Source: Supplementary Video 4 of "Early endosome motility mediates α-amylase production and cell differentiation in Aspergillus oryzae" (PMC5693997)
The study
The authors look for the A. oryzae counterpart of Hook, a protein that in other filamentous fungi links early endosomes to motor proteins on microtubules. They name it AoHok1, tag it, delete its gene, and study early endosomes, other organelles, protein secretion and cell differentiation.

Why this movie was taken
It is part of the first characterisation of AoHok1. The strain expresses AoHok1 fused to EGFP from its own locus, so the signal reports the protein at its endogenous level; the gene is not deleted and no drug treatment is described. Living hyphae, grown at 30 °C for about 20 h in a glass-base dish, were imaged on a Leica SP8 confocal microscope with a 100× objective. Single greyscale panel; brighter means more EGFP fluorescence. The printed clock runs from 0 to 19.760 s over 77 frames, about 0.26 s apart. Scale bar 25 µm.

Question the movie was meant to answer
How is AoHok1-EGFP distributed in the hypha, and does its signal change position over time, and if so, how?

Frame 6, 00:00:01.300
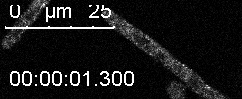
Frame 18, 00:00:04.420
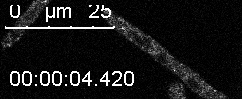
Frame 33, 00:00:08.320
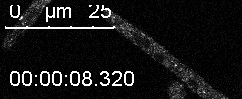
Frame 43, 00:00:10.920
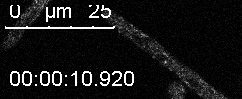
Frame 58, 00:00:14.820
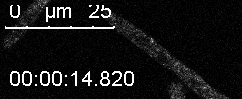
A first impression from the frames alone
AoHok1 at endogenous level rides on spots that run both ways, pause and turn. Seen: faint AoHok1-EGFP spots hold directed paths of roughly 2-6 µm at about 2-3 µm/s in both directions, including a 4.3 µm run (1.300-2.860 s) followed by a turn, while the hyphae stay put. Known: diffusion does not give sustained runs of this kind, and Hook proteins in A. nidulans and Ustilago link early endosomes to dynein, with an influence on kinesin-3 in Ustilago. Inference: AoHok1 stays on motile cargo in both directions, as a conserved adaptor would. The signal is close to noise and neither cargo nor motor is labelled, so several links are only probable.

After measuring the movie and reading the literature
Hook protein spots shuttle both ways along hyphae
In one movie of a filamentous fungus, faint spots of its Hook protein run in both directions along two hyphae at about 1.25-3.25 micrometres per second and at least one clearly stops and turns back, which the source paper already reports and plots.

In filamentous fungi, early endosomes shuttle along microtubules, and Hook proteins help attach their motors. The first reader saw dim AoHok1-EGFP spots running both ways, pausing and turning, and read this as an adaptor that stays on its cargo.

The decisive tests of that reading cannot be run here. AoHok1 was not imaged with a labelled endosome, after nocodazole, or in a motor mutant in anything I examined.

The movement itself is real. Kymographs of the straightened hypha show slanted tracks of both signs that vanish when frames are shuffled. A strict search found 11 run segments in two hyphae, against about 0.1 expected after shuffling; some belong to the same spot, leaving about 8 spots, 3 heading to the tip and 5 away. The clearest is in the left hypha: it runs tipward in frames 30-36, rests, and is back by frames 41-42, visible without processing. Drift is at most about 0.2 pixel.

Some details do not hold. The run named at 1.30-2.86 s is nearer 3.5 µm, barely passes threshold, and has no turn that I could find. Runs are not confined to the upper edge: 3 of 8 long-hypha segments lie there, though the fast signal is strongest there. A difference in speed between directions, which I considered, is contradicted by a fast tipward run.

Four AoRab5 movies give indirect support. Runs per 100 µm and 10 s were 34.6 and 43.8 in untreated and DMSO hyphae, but 4.7 with nocodazole and 2.2 without AoHok1. Motion there is reduced, not zero. Implanted bright tracks were found 12 of 12 times in each control, but dim ones mostly missed, so loss is shown for bright spots only, in one movie per condition. That AoHok1 rides on Rab5 endosomes is likely, about 0.85; which motors act is inferred from other fungi.

None of this is new. The text and video legend state bidirectional long-range AoHok1-EGFP motility, Fig 2C plots it with turns, probably from this same hypha by its resemblance to my kymograph, and Fig 8 draws AoHok1 between endosome and motor. In A. nidulans, HookA-GFP already serves as an early-endosome marker. What is added is a count and a speed range, about 1.25-3.25 µm/s with a 1.25 floor set by the search. The finding is a sound confirmation of a published result, with low interest.

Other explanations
1. Noise joined by eye: rejected as the general cause (11 segments against about 0.1 on shuffling; one turn visible directly). Below 0.02. Single faint tracks, including the turn after 2.86 s, may still be noise.
2. Drift or cytoplasmic flow: drift at most about 0.2 px, and spots move both ways in still hyphae. Below 0.02.
3. Motor-driven cargo other than Rab5 endosomes, or AoHok1 on a motor without endosome: not excluded, nothing here labels cargo. Against: AoRab5 runs are similar and are strongly reduced in the deletion. About 0.12.
4. Turns as crossings of two spots: possible at frame 36 of the long hypha; unlikely for the bright left-hypha spot.

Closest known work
Nearest: PMC5693997 (source, opened): same protein, movie, statement, plot and model. Left as new: only the counts and speeds.
PMC9802684 (opened, passages): A. nidulans HookA-GFP used as an early-endosome marker, piling up at the tip when dynein transport fails; same family, other species; the passages read do not describe its runs.
PMC4148197 (review, opened, passages): HookA and Hok1 link dynein to early endosomes, Hok1 also controls kinesin-3 binding, hook nulls lose retrograde motility.
PMC8303533 (review, opened, passages): A. oryzae AoRab5 motility, FTS/Hook/FHIP between endosome and motors, Aohok1 deletion.
PMC8730729 (opened, search term had no match; abstract only): FTS-Hook-FHIP links dynein to cargo.
The 2014 HookA and Hok1 primary papers were not read: ids PMC3998793 and PMC3998801, guessed from memory, were not in the collection.

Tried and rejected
Noise (frame shuffles). Drift (shift test; a first version gave uninformative exact zeros and a second call failed on an option, so both were replaced). Turn after the 1.30-2.86 s run: not found. Direction-speed asymmetry: contradicted. Earlier count of 17 separate runs: lowered, since some segments belong to one spot. Statement that controls show nearly no motion: narrowed to bright spots after implanting test tracks.

